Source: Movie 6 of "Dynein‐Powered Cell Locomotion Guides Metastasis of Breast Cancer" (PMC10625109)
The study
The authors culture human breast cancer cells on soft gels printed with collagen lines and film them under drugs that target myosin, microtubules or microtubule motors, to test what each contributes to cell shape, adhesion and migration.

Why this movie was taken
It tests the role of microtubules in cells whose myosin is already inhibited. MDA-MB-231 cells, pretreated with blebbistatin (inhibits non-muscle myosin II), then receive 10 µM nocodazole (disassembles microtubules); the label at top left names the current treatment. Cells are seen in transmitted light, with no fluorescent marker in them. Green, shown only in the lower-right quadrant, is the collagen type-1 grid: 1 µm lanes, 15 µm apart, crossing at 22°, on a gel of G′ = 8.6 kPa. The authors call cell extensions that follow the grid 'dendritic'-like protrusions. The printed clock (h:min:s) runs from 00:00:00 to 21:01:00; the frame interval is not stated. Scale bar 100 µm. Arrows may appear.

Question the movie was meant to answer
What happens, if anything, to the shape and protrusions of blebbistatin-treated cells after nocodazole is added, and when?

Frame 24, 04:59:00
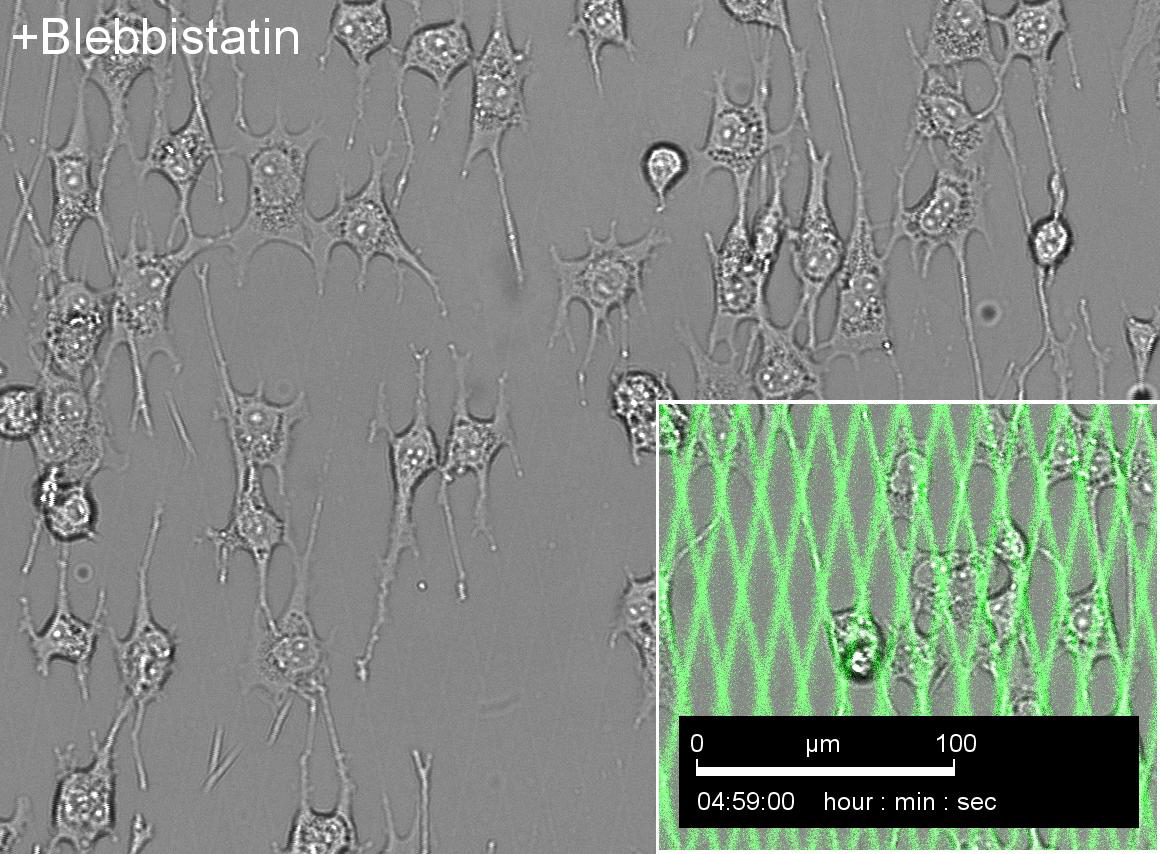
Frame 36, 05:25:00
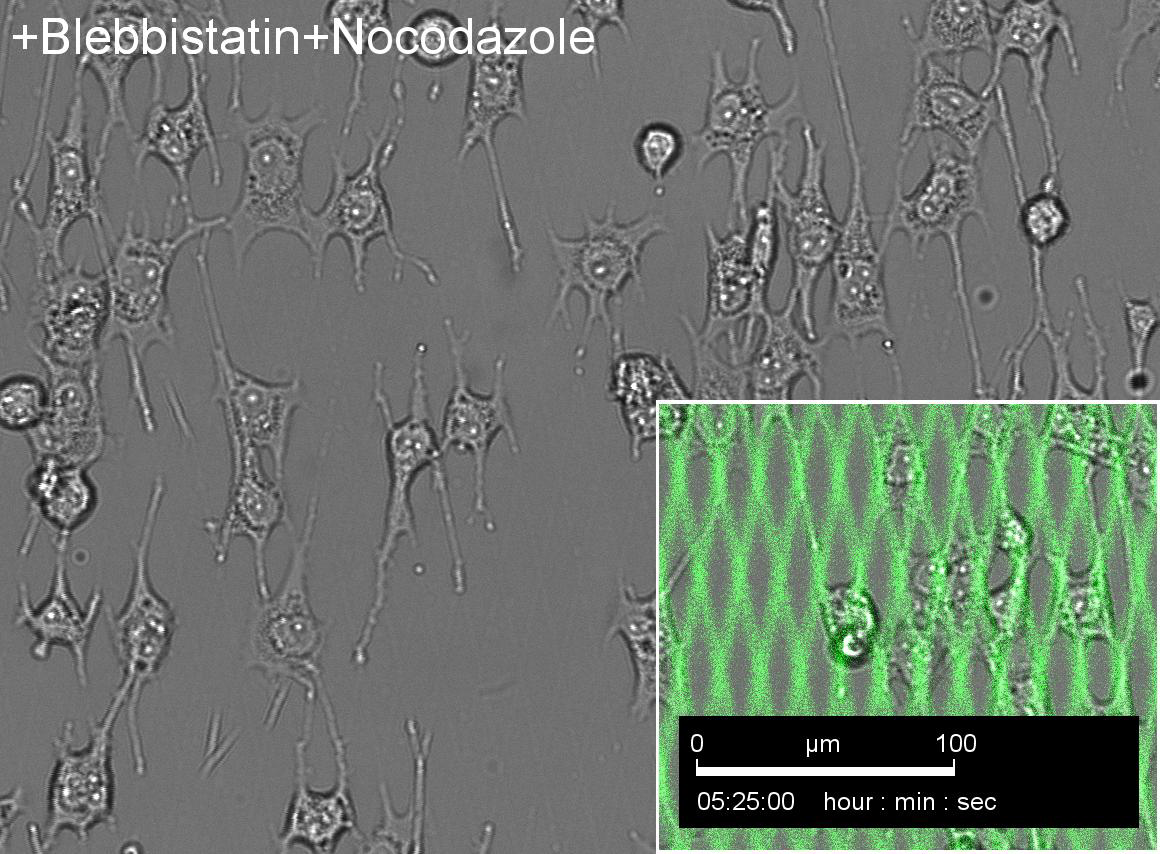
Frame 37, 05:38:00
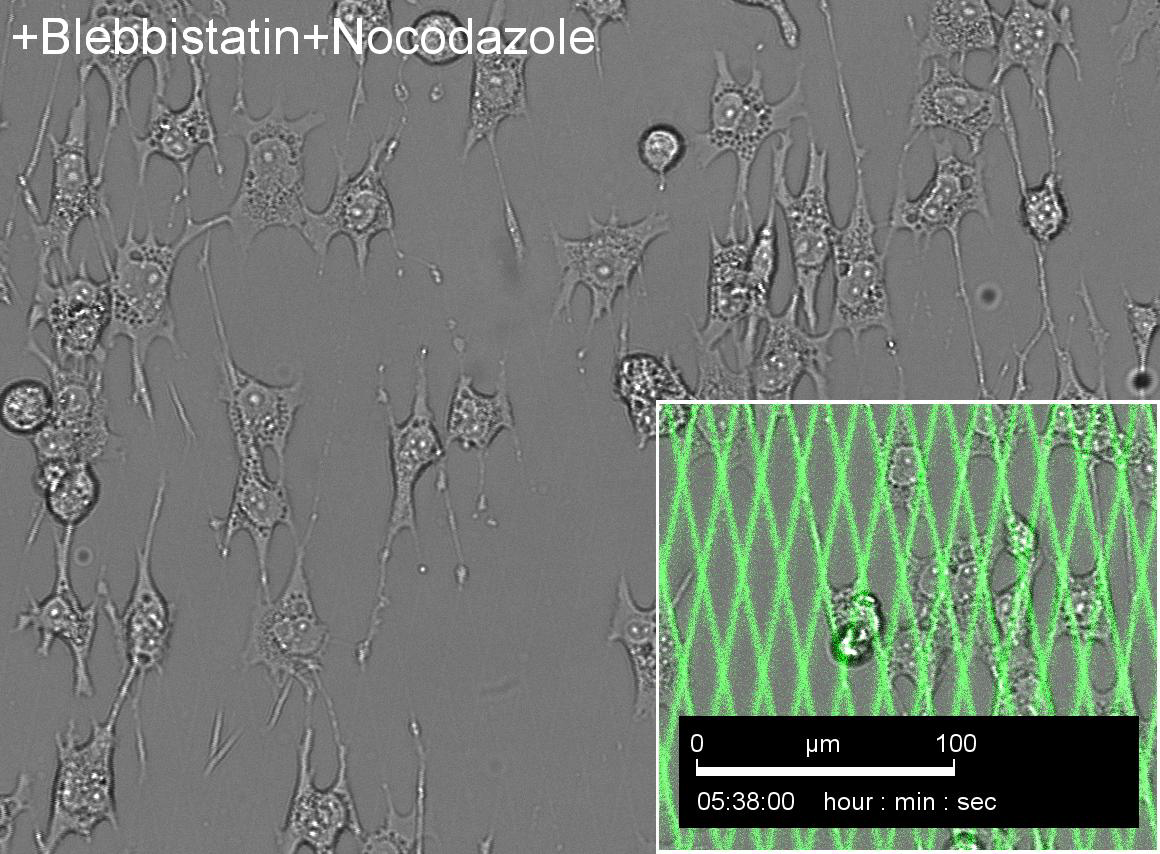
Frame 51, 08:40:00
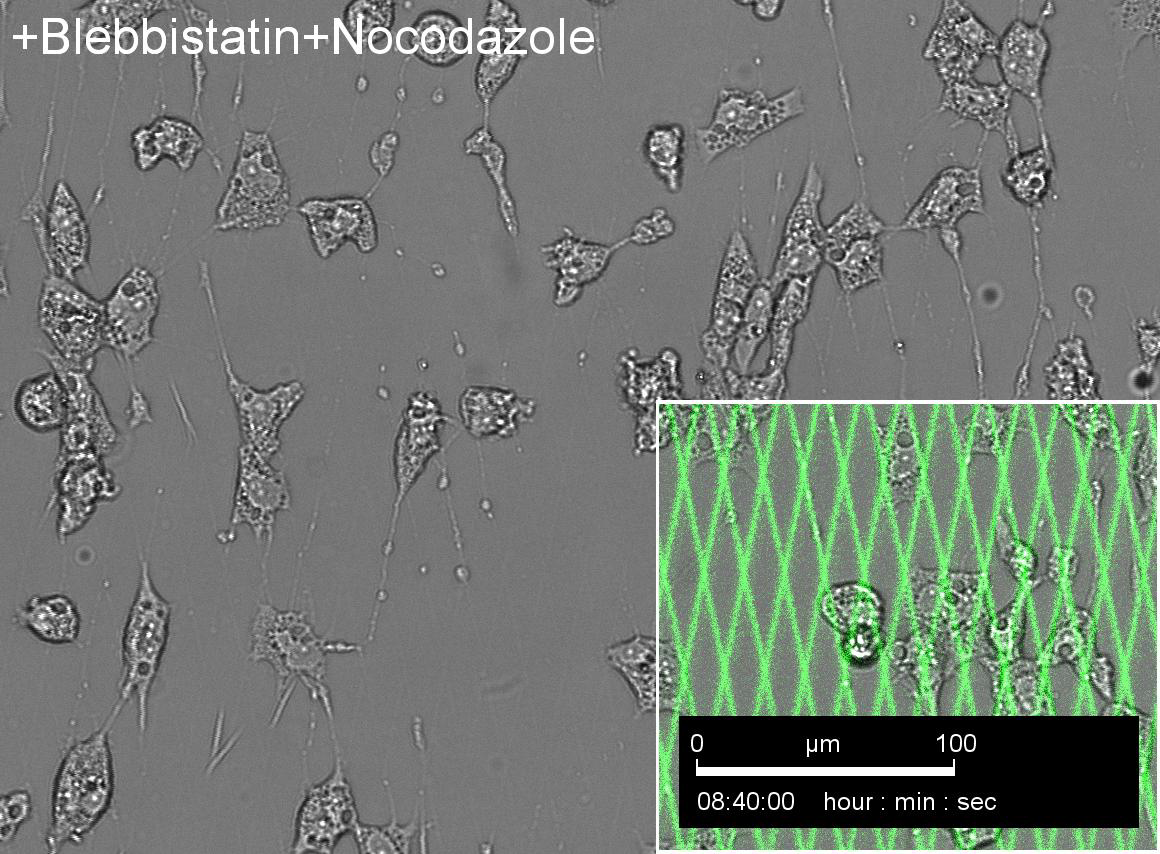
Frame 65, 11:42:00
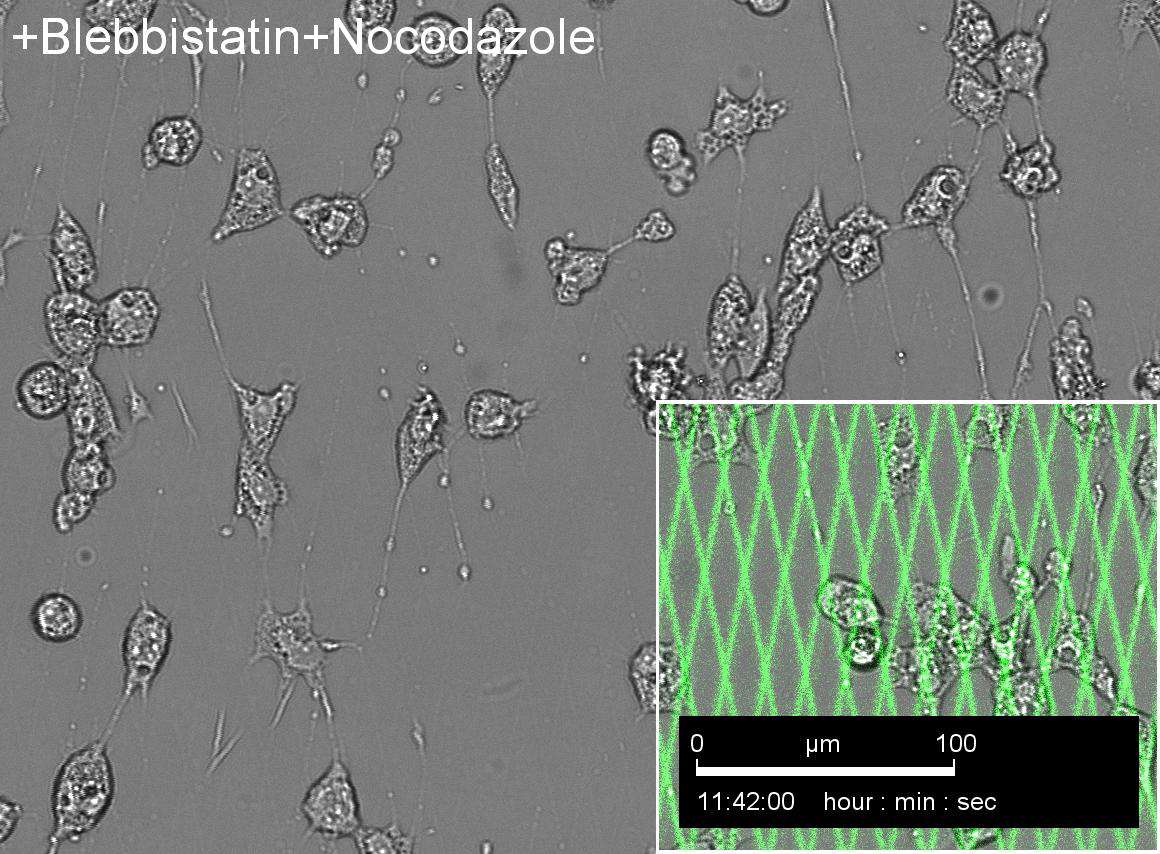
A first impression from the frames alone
Branched shape is lost even though myosin II is inhibited: a short lag, then fast collapse, then slow rounding. Seen: cells stay branched and active for five hours under blebbistatin. Little general change shows 13 min after the nocodazole title (05:25). Thinning and beading are widespread at 05:38, and most long processes are gone by about 07:09. Known: microtubule loss releases GEF-H1 and activates RhoA, so retraction after nocodazole is usually blamed on contraction. Inference: with most myosin pull removed, the collapse favours loss of microtubule support (stiffness, motor-driven pushing, transport). The onset is bracketed only to the 13-min sampling, and the 05:25 frame is defocused, so thinning may have begun earlier.

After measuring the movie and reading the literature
Without microtubules, myosin-blocked cells' long arms break up
In one movie, breast cancer cells whose myosin motor is blocked keep long branched arms for five hours, but within about half an hour of adding a microtubule-destroying drug many arms thin into beads and break up, and the cells then slowly shrink and round.

Not available first: vehicle, washout, nocodazole-alone and ROCK-inhibitor arms, and any tubulin, phospho-myosin or traction readout. The cause inside the cell is therefore untested; what follows is from one field in one movie.

Blebbistatin-treated MDA-MB-231 cells grow long branched arms along collagen lines. Do the arms fall when microtubules are removed although myosin is already inhibited?

They do. Over five hours of blebbistatin the covered area rises from 0.30 to 0.38. The title is one image repeated eleven times. The next frame, 05:25, is darker, shifted and defocused but shows no beading. Beads outside cell bodies go from 8-14 before to 17 at 05:38 and 28 at 06:30. Area falls to 0.29 by 08:27, half of that within about 52 min of the title, then slowly to 0.20. The lag is good only to the 13-min sampling, and defocus could hide its end.

Many arms break up where they lie: 25 of 28 beads at 06:30 sit on former cell or arm area, against about a quarter of random points, and about 8 of 10 tips followed by eye in one crop left a remnant. Against this, some arms in a second crop withdrew, single beads re-detected poorly (39% after about four hours), and two automatic shape measures did not show the loss of branching. Some threads last for hours.

Branched cells persist in 2 of 2 blebbistatin-only movies, though one is on stiffer gel, one is short, and neither has a second addition. In the one dynarrestin movie arms mainly withdraw into rounding bodies.

Loss of support is the best reading but only partly supported. Nocodazole activates RhoA and rounds this cell line in about 30 min, and nothing shows that myosin stayed blocked. A thread pulled between an anchored tip and the body could also bead. Vacuoles before the drug add a toxicity caveat.

The source paper already reports disruption followed by bead-like fragments, calls microtubules the bearing core, and shows it in Figure S4a. An earlier grid study found microtubules dispensable for developing guided dendritic protrusions, so formation and maintenance may differ. Dendritic cells without microtubules and with ROCK inhibited also rupture. Left as new are only the timing and a tentative contrast with dynarrestin. The finding is true, already reported and of modest interest. A useful next test is vehicle against nocodazole, with and without a ROCK inhibitor, filmed at seconds.

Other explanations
1. Residual or recovered contraction through GEF-H1/RhoA (about 0.3). For: nocodazole activates RhoA and many MDA-MB-231 cells round in 30 min (PMC7399486), similar timing; block by 25 µM blebbistatin may be incomplete; blebbistatin is blue-light sensitive (PMC4886532, abstract only) and the grid was imaged live (it defocuses at frame 36; excitation wavelength not established); some arms withdraw. Against: cells stayed branched through 5 h of the same imaging, and most followed tips left remnants. Not excluded.
2. Medium change, disturbance or solvent (about 0.07). For: jump and brightness drop at frame 36. Against: loss is progressive over hours and frame 36 looks intact. No vehicle arm.
3. Blebbistatin toxicity or phototoxicity alone (about 0.05). For: vacuoles from about frame 19. Against: area and branching kept to 05:12; Movie 3 area steady at 0.31-0.36 from about 1 h, but on a stiffer gel with different imaging.
4. Focus or display artefact (<0.02): only frame 36 is clearly defocused.
5. Loss of dynein-driven force, the authors' model: not separable from loss of structural support here.

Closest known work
Nearest: PMC10625109 (source, opened): same movie, same result and same support explanation. Left as new: only the measured timing and the tentative contrast with dynarrestin.
PMC6244288 (opened): carcinoma cells under blebbistatin; microtubules needed for dendritic protrusions on dense nanolines but 'dispensable' during development of guided dendritic protrusions on biaxial grids (drugs given 5-10 min before cell contact; 50 µM nocodazole). Differs: formation, not maintenance; different grid; cell line for that panel not verified. It runs counter to a simple rule that guided arms always need microtubules.
PMC6226003 (opened): disrupting contractility and microtubules together reduces 1D protrusion on microlines; no beading time course.
PMC7265309 (opened, passages): dendritic cells with nocodazole plus ROCK inhibitor lose coherence and rupture; same logic, different cell and setting.
PMC7399486 (opened, passages): nocodazole activates RhoA and rounds MDA-MB-231 cells; no blebbistatin-pretreated arms in the passages read.
PMC2712961: not in the open collection, not used.

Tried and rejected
Process length and number: remnants still count as processes (n 34-38 just before, about 29-41 after), so it does not measure collapse. Perimeter/sqrt(area): nearly flat in Movie 6 but 33.7 to about 21 in Movie 5, so the measure works where arms withdraw, and automatic shape complexity did not confirm the loss of branching in Movie 6. Bead persistence: poor. Frame 36 as proof of a lag: rejected because of defocus and handling. Random-point null for beads: loose, since beads arise only near cells. Not run: bead or tip counts in Movies 3-5 and a blinded tip count in Movie 6, so the comparison is by eye; the last calls of the budget were kept for filing. Searches 24, 27, 28, 30 gave no closer match.

